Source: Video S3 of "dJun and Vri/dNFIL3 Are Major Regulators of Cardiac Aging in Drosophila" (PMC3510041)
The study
The authors compare gene expression in young and aging adult fly hearts, then change candidate genes only in the adult heart, or give drugs, and measure how the heart beats at different ages.

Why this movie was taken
It is part of the basic description of their live heart assay in control flies; companion movies show 10- and 45-day-old flies. This is one intact 60-day-old male (w/Y; UAS-mitoGFP/+; Hand-GS/+), with no candidate gene altered. A heart-specific driver, switched on by RU486 in the food, makes mitochondria-targeted GFP in the heart, so the bright signal labels the cardiac tube. The fly is anaesthetised with triethylamine, fixed by its wings and filmed through the cuticle with a fluorescence stereomicroscope. Single panel, greyscale. The methods give 1000 frames at 32 frames/s; the caption gives a movie speed of 10 frames/s. The file holds about 500 distinct frames among 1000, so real time per frame is unsure. No scale bar or clock.

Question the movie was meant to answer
How does the heart of a 60-day-old control fly beat, in rate, regularity and diameter?

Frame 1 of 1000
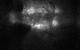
The heart of this 60-day-old fly is a muscular tube under the dorsal abdominal cuticle, built largely from two facing rows of cardiomyocytes around a single lumen. Mitochondria-targeted GFP, driven by Hand-GS, marks these mitochondria-rich cells. Here they form two roughly parallel bright walls flanking a dimmer space that is probably the lumen. Hand is also active in pericardial cells, so some of the rounded bright patches, such as those at one end of the tube, may be pericardial cells rather than heart muscle. The uneven brightness could reflect mitochondrial density, reporter level or overlying cuticle.

In flies generally, the beat is myogenic: pacemaker activity spreads along the tube, calcium drives actomyosin shortening, and the walls move inward to push hemolymph along. As they relax, hemolymph re-enters through valved ostia. Other work links age to slower and less regular beating.

The movie tests how fast, how evenly and how widely this old control heart beats, from the changing distance between its walls. At this moment the walls stand well apart, so the tube is open and perhaps relaxed (diastole). One frame cannot establish the phase, because the fully dilated and contracted widths are not yet known.

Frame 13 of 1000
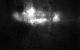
The heart completes one beat and starts another. Its walls move inward around frames 3–5, spring back by 7, rest for several frames, then close in again, now to little more than half the opening width. The rest at 7–11 is only about five sixths as wide as the opening frame, so frame 1 was fuller diastole and the tube had not finished refilling when the next beat arrived. Shortening is abrupt, and the lumen reopens over a few frames. The pattern fits calcium-triggered actomyosin contraction, then calcium removal and elastic recoil, though calcium is not imaged here.

In the first beat the far end is pulled in at frame 3 while the paired patches at the other end are still partly apart; by 13 the patches are fully together. The two rounded patches draw together with the walls, so they are either heart muscle or pericardial cells tethered to it.

The mitoGFP signal brightens as the tube narrows, probably because the mitochondria are packed closer or brought into focus; new GFP could not appear this quickly. The first squeeze looks shallower than the second. Two beats cannot establish regularity.

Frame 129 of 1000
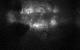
The old heart fires a rapid train of about thirteen beats, then stops and refills. From frame 13 to about 115 a contraction comes every six to ten frames, mostly six to eight, apart from one gap of fourteen before 91. Between these beats the lumen reopens only to roughly 70–85% of its full width, so the next contraction usually starts before filling is complete. Each squeeze ends at nearly the same shape; the walls at frame 71 are drawn together almost exactly as at 13, so the cardiomyocytes keep shortening to a similar depth.

After the squeeze at 115 the lumen opens quickly and keeps widening slowly through 119–129, giving the widest opening of this stretch. Successive images are all relaxed, so this is a genuine diastolic pause, probably a gap in pacemaker firing or a failure of its impulse to spread.

The tube also moves lengthwise. In contraction the far end is drawn toward the paired rounded patches, which hardly shift, so the heart shortens as it narrows. Adult fly hearts have mostly circular myofibrils plus a ventral longitudinal muscle layer [PMC10744189], which may contribute, as may uneven anchoring.

mitoGFP brightens at systole and fades on reopening, supporting packing or focus as the cause.

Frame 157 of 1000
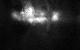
The old heart ends its pause and contracts four times at shortening intervals. The squeezes fall near frames 133, 143, 153 and 157. The first two are ten frames apart, with the lumen reopening and slowly widening between them; the last two are only about four frames apart, with a brief partial reopening at 155. The samples at 152 and 157 are therefore separate beats, not one long systole.

The lumen reopens less at 138 and 148 than at 129, because the closely spaced beats leave less time for refilling.

The tube does not narrow evenly, and the order can be read here. At 143 the paired patches have merged while the wall toward the opposite end still bows outward, and that wall is drawn in two frames later. At 151 the patches are closing while the far end has not moved at all; by 153 both regions are narrowed and the far end is pulled in. In these beats contraction starts at the patch end and spreads along the tube, as expected if the impulse is conducted from cardiomyocyte to cardiomyocyte. The bowing wall may be hemolymph pushed ahead of the wave.

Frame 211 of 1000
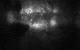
The old heart fires another rapid train, then relaxes into a full diastolic rest. Contractions follow near frames 157, 163, 171, 177, 187, 193 and 199, mostly six to ten frames apart. The squeezed shapes at 157 and 193 nearly match, so the cardiomyocytes keep shortening to a similar end point. The narrowed samples at 157–166 belong to two beats, with partial reopening between them.

During the train the lumen rarely regains its full width. After the beat at 199 it does, in two stages: most of the width returns within about four frames, and the tube then widens slowly through 211. The fast stage fits calcium removal and elastic recoil, the slow one passive filling, though neither calcium nor flow is measured. The present full opening makes lasting failure to relax unlikely.

The patch end leads again in at least two beats: at 169 and 191 the paired patches are together while the opposite wall bows outward, and the squeeze reaches that wall two frames later. In the present rest the patches are apart and the far end has moved back outward, so the tube lengthens again as it fills.

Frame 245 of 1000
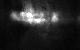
The old heart pauses fully relaxed, then beats four times and is in systole again now. The lumen stays open and slowly widens from 211 through 217 in successive images, so this is a real diastolic rest. A single beat at 219–221 interrupts it, followed by a second, shorter rest from 223 to 231; then contractions come at 233–235, 239 and 243–245.

The beat at 219 starts differently from those in the trains. The far end is already pulled in and the neighbouring wall is bright and rounded while the paired patches are still wide apart; two frames later the patches have come together and the far end is easing back. This contraction therefore began at the far end and travelled toward the patches. The beat at 243 runs the other way, with the patches together while the far wall bows outward, before both are narrowed at 245. Adult fly hearts are known to beat in both directions [PMC4087024], and a switch of leading pacemaker after a pause would explain it, though electrical activity is not imaged.

The lumen is almost fully open two frames after 221, so recoil is quick.

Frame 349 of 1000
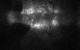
The old heart runs through a long train of about thirteen beats and ends wide open. Contractions come near frames 251, 257, 263, 269, 281, 287, 297, 305, 311, 319, 325, 337 and 341, mostly six to ten frames apart. The tightly narrowed shapes at 245, 280 and 297 nearly match, with the walls closing to about half their open spacing or less, so the cardiomyocytes keep reaching a similar end point. The shapes at 280 and 297 are separate beats, with another beat and two partial reopenings between them, so no held systole occurs here.

Refilling depends on the time available. After six-frame intervals the lumen is only about three quarters open, as at 314, whereas it is wider at 332 and nearly full now, once no further beat follows. This is incomplete filling during rapid firing, not slow relaxation.

Most of these beats fit a start at the patch end, most clearly at 279 and 317, where the paired patches are together and the far wall bows outward. At 335, after a slightly longer pause, the far end is pulled in while the patches are still apart, so that beat began at the far end.

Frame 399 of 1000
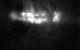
The old heart takes a long diastolic rest, then beats three times and is in systole. From frame 345 to 379 every successive image shows the lumen open, the paired patches apart and the far end relaxed, so this is a true pause rather than repeated sampling of one phase. During it the tube keeps widening slowly, by roughly a sixth, as expected of a relaxed tube that goes on filling. The preceding train beat every six to ten frames, so about forty frames between beats means that several expected beats were dropped. Pacemaker firing was probably delayed or its impulse failed to spread. In 60-day-old flies such asystoles are more frequent than in young ones [PMC4087024], but this one fly cannot show that age is the cause.

The beats that follow are near 381, 389 and 397–399. The lumen reopens almost fully before 389 and partly before 397, so the shapes at 382, 391 and 399 come from three contractions and not one slow closure. At 391 and 399 the far wall is drawn in after the patches and far end have moved, the late state of each squeeze. Closure again reaches the usual depth, so contractility looks preserved.

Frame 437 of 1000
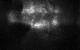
The old heart fires another rapid train and then relaxes fully. After the squeeze at 399 the lumen is partly open again by 401, and contractions follow near 403, 411, 417, 427 and 431–433. The narrowed samples at 399 and 405 are therefore separate beats with reopening between, and a further beat starts near 411; none is a held systole. Between these beats the tube regains at most about four fifths to nine tenths of its full width, so it is often squeezed before refilling is complete.

The patch end leads at least two of these contractions. At 409 the paired patches are closing while the far end is still at rest and the far wall is wide; at 411 both regions are narrowed. At 424–425 the patches are drawn together although the rest of the lumen is wide and the far wall bows slightly outward, and the far end is pulled in by 427. The far wall is drawn in last and is still narrowed as the patches begin to part, at 405 and 419.

At 437 the patches are apart and the lumen regains its resting width within a few frames of the last squeeze, so a lasting contracture is excluded.

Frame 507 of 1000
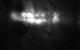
The old heart beats in short groups separated by real pauses. Contractions come near frames 445–447, 451 and 457; the lumen then stays open from 461 to 475, widening slowly. One isolated beat at 477 follows, with almost full reopening within two frames and a second short rest to 483, and then a new train at 485–487, 493, 499 and 505–507. Intervals thus range from about six to twenty frames within this stretch, so the rhythm is uneven. Firing was probably interrupted rather than contraction weakened, since closure is deep each time.

The train shows the order within a beat. At 484 the paired patches are together and one wall of the still-broad far tube bows outward; by 487 the squeeze has reached it. Hemolymph displaced from the contracting patch end could distend that relaxed segment, although lengthwise pulling could also do this. At 449 and 495 the reverse holds: the patches are separating and the far end is back near rest while the far wall is still drawn in. Contraction and relaxation therefore both begin at the patch end in these beats and reach the far wall last.

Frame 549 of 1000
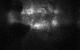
The old heart finishes a train of rapid beats and ends in full diastole. After the squeeze at 507 it contracts near 513, 517–519, 527–529, 535–537 and 541–543, with only partial reopening between, then relaxes. The nearly matching 514 and 528 shapes show reproducible shortening.

Frames 521 and 535 catch the paired patches about equally far apart, but the far tube is drawn in at the first and wide, even bowed past its resting width, at the second. The same state at the patch end thus goes with two states downstream, as expected if contraction and relaxation both start at the patch end and spread away, with 535 early and 521 late in a beat.

At 535 the far end is still at its resting position, and two frames later it is fully pulled toward the patches as the whole tube narrows. Bowing thus precedes the lengthwise pull, so displaced hemolymph explains it better, though pressure and flow are not measured. The lumen reopens to about seven tenths within two frames of 543 and is nearly full by 549, so relaxation is quick. The intervals alone, from about four to ten frames, are uneven.

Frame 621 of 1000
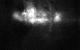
The old heart contracts about nine times here, in groups divided by full diastolic rests. Beats come near 559, 561–563, 567 and 571–573; the lumen then reopens for 575–581, contracts at 583–585, rests again from 587 to 597, and beats at 599–601, 607, 613 and 619–621. The narrowed samples at 573 and 585 are therefore separate beats with a clear reopening between, and no prolonged systole occurs. The resting widths at 557 and 597 match, and pauses of different length make the rhythm uneven, probably through variable pacemaker firing.

The contraction starts at different ends in different beats. At 561 the far end is pulled in while the paired patches are apart, and at 563 the patches have closed as the far end eases back, so that beat most likely began at the far end. At 599 the opposite happens: the patches draw together first while the far wall balloons well past its resting position, and the far end is pulled in two frames later. Adult fly hearts are known to reverse direction [PMC4087024].

At 585 and 609 both walls have moved in while the far end is returning to rest, the late state of a squeeze.

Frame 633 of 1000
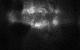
The old heart finishes one squeeze, begins the next after only partial refilling, then relaxes fully. At 623 the patch end is reopening while the far wall is still drawn in; by 625 the patches are together again while the far wall bows outward, and by 627 the squeeze matches 621. This supports a contraction starting at the patch end and displacing hemolymph into the still-relaxed far segment.

The far end is already pulled in at 625 and released at 623, so lengthwise shortening precedes far-wall narrowing and relaxes sooner.

These squeezes are six frames apart, and the lumen between them reaches only about two thirds of its full width. After 627 it reopens to more than four fifths within two frames and goes on widening to 633 without another beat, so the next interval is longer. If frames are evenly timed, this is direct evidence of uneven rhythm, perhaps from variable pacemaker firing. It also shows why filling varies: the tube recoils quickly but completes its filling only when the next beat is delayed.

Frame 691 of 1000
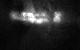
The old heart beats slowly and singly, then enters a new rapid train. From 633 the lumen stays open to 645, but an isolated contraction at 647–649 breaks the rest; a second rest follows to 665, another single beat at 667, and a third rest to 677. These beats are about twenty and fourteen frames apart, against six to eight in the trains, so several expected beats are missing while the muscle remains fully able to contract. Pacemaker firing was probably slowed, although blocked conduction could also keep the muscle quiet. In each rest the tube goes on widening slowly.

From 679 the train starts, with beats near 679–681, 685 and 689–691, each followed by only partial reopening. The shapes at 681 and 691 therefore belong to different beats. The squeeze reaches its usual depth, so the unevenness lies in rhythm rather than contractile strength.

The direction is not fixed. At 647 the far end is strongly pulled in while the paired patches are still apart, and they come together only at 649, as the far end eases back. At 679 the far end again leads. At 689 the patches are fully together before the far wall is drawn in.

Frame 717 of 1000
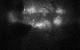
The old heart fires a rapid cluster of beats, then returns to full diastole. After the squeeze at 691 it contracts near 695, 701–703 and 709–711, six to eight frames apart at the later beats and closer at the first. The walls at 691 and 703 reach near-matching shapes, so depth is maintained. At 695, 700 and 708 the paired patches are together and the far end is pulled in while the far wall is still broad; it is drawn in about two frames later, so the squeeze reaches the far wall last in each beat.

The patches do loosen between beats, at 693 and 699, but only partly, and the lumen regains just two thirds to three quarters of its full width. The patch end therefore relaxes and contracts again with the rest of the tube, and there is no need to suppose that it stays contracted.

By 713 both regions are reopening, and by 717 the tube is close to its usual resting width, so recoil is quick. Rapid firing with shallow refilling, followed by fuller opening as soon as firing stops, suggests that beat interval sets how much the heart fills.

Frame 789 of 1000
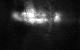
The old heart contracts about nine times here, in groups separated by two full rests, and ends in another squeeze. Beats come near 719–721, 727–729 and 733; the lumen is then fully open from 737 to 745, contracts at 747–749, 753 and 757–759, rests again from 761 to 771, and beats at 773, 777–781 and 789. The apparent alternation of open tubes at 717, 741 and 765 with contracting ones between comes from sampling across these groups, and does not mean a steady rhythm.

Filling follows the interval. Within a group the lumen often reopens only to about three quarters of its full width, whereas it is complete in the two rests, so relaxation is full only when the next beat is delayed.

At 729 both walls are drawn in, yet the patches are starting to separate and the far end is easing back, the late state of a squeeze. At 751–753 the patches are together while one far wall bows outward, as in an early systole starting at the patch end. At 773 the far end is strongly pulled in while the patches have not fully closed, so that beat may have started there. The squeezes at 777 and 789 are separate beats with a reopening between.

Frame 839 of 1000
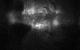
The old heart runs through its most regular train here, then relaxes fully. After the squeeze at 789 contractions come near 797, 805, 813, 821, 827 and 833, first eight frames apart and then six. Between each pair the lumen reopens, to about 75–90% of its full width, so this is not a prolonged contraction; samples taken about every eight frames simply catch each squeeze in turn. Steady spacing over several beats shows that the pacemaker can still fire evenly for a while in this heart.

The leading end changes within the train. At 795 the far end is pulled in and its wall is bright while the paired patches are still wide apart, and they close by 797, so that beat began at the far end. At 803, 811 and 819 the patches draw together first while the far end is near rest and the far wall bows outward, progressively more; the squeeze reaches that wall in the next image. Those beats began at the patch end, and the bowing probably reflects hemolymph pushed into a relaxed segment.

After the beat at 833 the lumen is wide by 837 and the patches and far end have reached their resting positions by 839, so full relaxation excludes permanent contracture.

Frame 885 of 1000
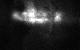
The old heart beats once more, takes a long diastolic rest, then resumes beating. The tube is open at 839, contracts at 841–843, and from 845 to 865 stays relaxed in every successive image, with the paired patches apart, the far end relaxed and the lumen slowly widening. That is a true pause about three times as long as the beat intervals of the preceding train. A single beat at 867 ends it, a shorter rest follows, and contractions come at 879–881 and 883–885. Pacemaker firing therefore probably varies, though it is not measured.

At 870 the walls are still modestly drawn in while the patches are already apart, the late state of the beat at 867. At 877 the tube is distended past its resting width: one wall bulges outward, the patches are spread farther apart than at rest, and the far end has begun to move in. A squeeze follows by 879. The distension thus comes just before systole, and contraction beginning at or beyond the far end could have pushed hemolymph into the visible tube; inflow from outside the view would look similar.

By 885 the walls close to about half their resting width, so contractile strength is preserved.

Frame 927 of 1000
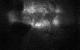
The old heart squeezes deeply about six times with incomplete relaxation between, then refills fully. After 885 contractions come near 889, 897, 903, 911–913 and 917–919. The near-matching shapes at 885 and 913 show the cardiomyocytes reaching their usual end point, and at 919 the tube is the narrowest of this stretch.

Between beats the lumen opens only to about 65–85% of its resting width, as at 892, 899 and 901, with the paired patches still fairly close. With beats four to eight frames apart, the next contraction probably starts before filling is complete; calcium left over from the previous beat could add to this, but is not measured.

The patch end leads where the order is visible: at 895 and 911 the patches are together while the far wall is still broad, and that wall is drawn in two frames later. At 920 the far wall is still drawn in while the far end is returning to rest, the late state of the beat at 917–919.

After that beat relaxation is quick. By 923 the lumen is more than four fifths open and by 927 the walls, patches and far end have returned to rest, which excludes permanent contracture.

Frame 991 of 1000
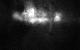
The old heart contracts about eight more times, at first singly and then rapidly. Between the open tubes at 927 and 938 lies a beat at 931. The lumen then opens beyond its usual resting width by 939–941, with the paired patches spread and the far end starting to move in, just before the squeezes at 943 and 948. This presystolic stretching suggests hemolymph entering or being pushed into the visible tube, probably by contraction elsewhere.

After a beat at 953 the lumen opens through 957–963, then contracts at 965–967, 971, 979–981, 985–987 and 991. At 959 one wall is still slightly drawn in and the lumen is about five sixths open, then widens further by 963, so it is a relaxation still in progress. The sample at 970 lies between two closely spaced beats.

At 965 the far end is fully pulled in while the patches have not quite closed, whereas at 979 the patches are together and the far wall is still broad, so the two ends probably take turns in leading.

Overall, this heart still shortens deeply, but its beats come in rapid groups with pauses between, and short intervals leave it incompletely filled. Uncertain frame timing prevents a firm rate, and comparison with younger flies is needed to attribute this to age.

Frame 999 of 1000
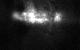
The old heart finishes one rapid squeeze and begins another without a full rest between them. At frame 992 both walls close in while the paired patches are together. By 995 the patches have parted and the far end is back near rest, yet one far wall is still drawn in. At 996 the patches are together again, the far end is pulled in and that wall is broad; by 999 it has been squeezed inward.

This repeats the 623–627 sequence, so contraction in these beats most likely starts at the patch end and pushes hemolymph into the far segment as it relaxes. Frame 991 is the start of a beat rather than a held contraction.

Two matching early phases about six frames apart, with the lumen reopening to only about 60% of its full width between them, are typical of the rapid trains in this heart. Deep, rapid contraction and incomplete filling are clear; uncertain timing prevents a true rate.

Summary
This old fly's heart is a myogenic tube: cardiomyocytes shorten around a lumen to drive hemolymph, then relax so it refills. mitoGFP marks these cells. Its local brightness rises strongly as the walls close while the total changes by less than a tenth, so packing or focus explains it. The tube rests wide open (frames 1, 211, 549, 927) and squeezes to about half its outer width (245, 573, 789, 999), to a similar depth throughout. It also shortens lengthwise, the far end being drawn toward the paired patches.

The heart beats in trains, a contraction every six to eight frames in most of them, separated by real pauses with every image relaxed (117–131, 203–217, 345–379, 461–475, 587–597, 845–865). Some beats stand alone between rests (219, 477, 647, 667, 867). No held systole occurs; the narrowed samples at 789–822 are a train of beats about eight frames apart. Filling follows the interval: between six-frame beats the lumen reopens to only about three quarters of full width, and it keeps widening slowly in the pauses.

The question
The movie answers diameter and regularity well, rate only in frames. Diameter: the spacing between wall centres falls to roughly 40% of the open state (outer width to about 50%), although absolute size needs a scale. Rate: about 110 contractions in 1000 frames would be about 3.6 per second at 32 frames/s, or 1.1 at 10 frames/s; in trains, 4–5 or 1.3–1.7. Regularity: the beat is clearly uneven, with intervals from 4 to 40 frames, a median of 8, and a standard deviation over half the mean. The longest gap, 341 to 381, would be 1.25 s or 4 s. Other work finds more asystoles in 60-day-old flies [PMC4087024]. In the companion movies, over as many frames, the 10-day fly contracts more often (at least 168 beats, barely resolved) with shorter rests, and the 45-day fly about 100 times with intermediate rests. Three single flies cannot establish an effect of age.

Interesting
1. The leading end switches. In many train beats the patches close first while the far wall bows outward (151, 535, 599, 819); after pauses the far end often leads while the patches are still apart (91, 219, 335, 647, 679). This suggests two pacemakers and reversal of the wave, known in adult flies. I am fairly confident of the two orders, less of the cause, since anatomical orientation is unmarked. Triethylamine shifts beat direction in mosquitoes [PMC3713048], so anaesthesia could contribute. Fast calcium imaging at both ends would test it.

2. Firing comes in bursts. Bursts with dropped beats could reflect an unstable pacemaker, conduction block or modulation by nerves and hormones. Confidence is high for the pattern and low for the cause. Voltage recording along the tube, with and without innervation, would separate these.

3. The visible tube is sometimes stretched past its resting width just before a squeeze (599, 877, 941). Hemolymph pushed from a segment that contracts first could do this. Confidence is moderate at 599, where the patches lead, and low at 877 and 941, where the source may lie outside the view. Imaging the whole heart with tracer particles would test it.

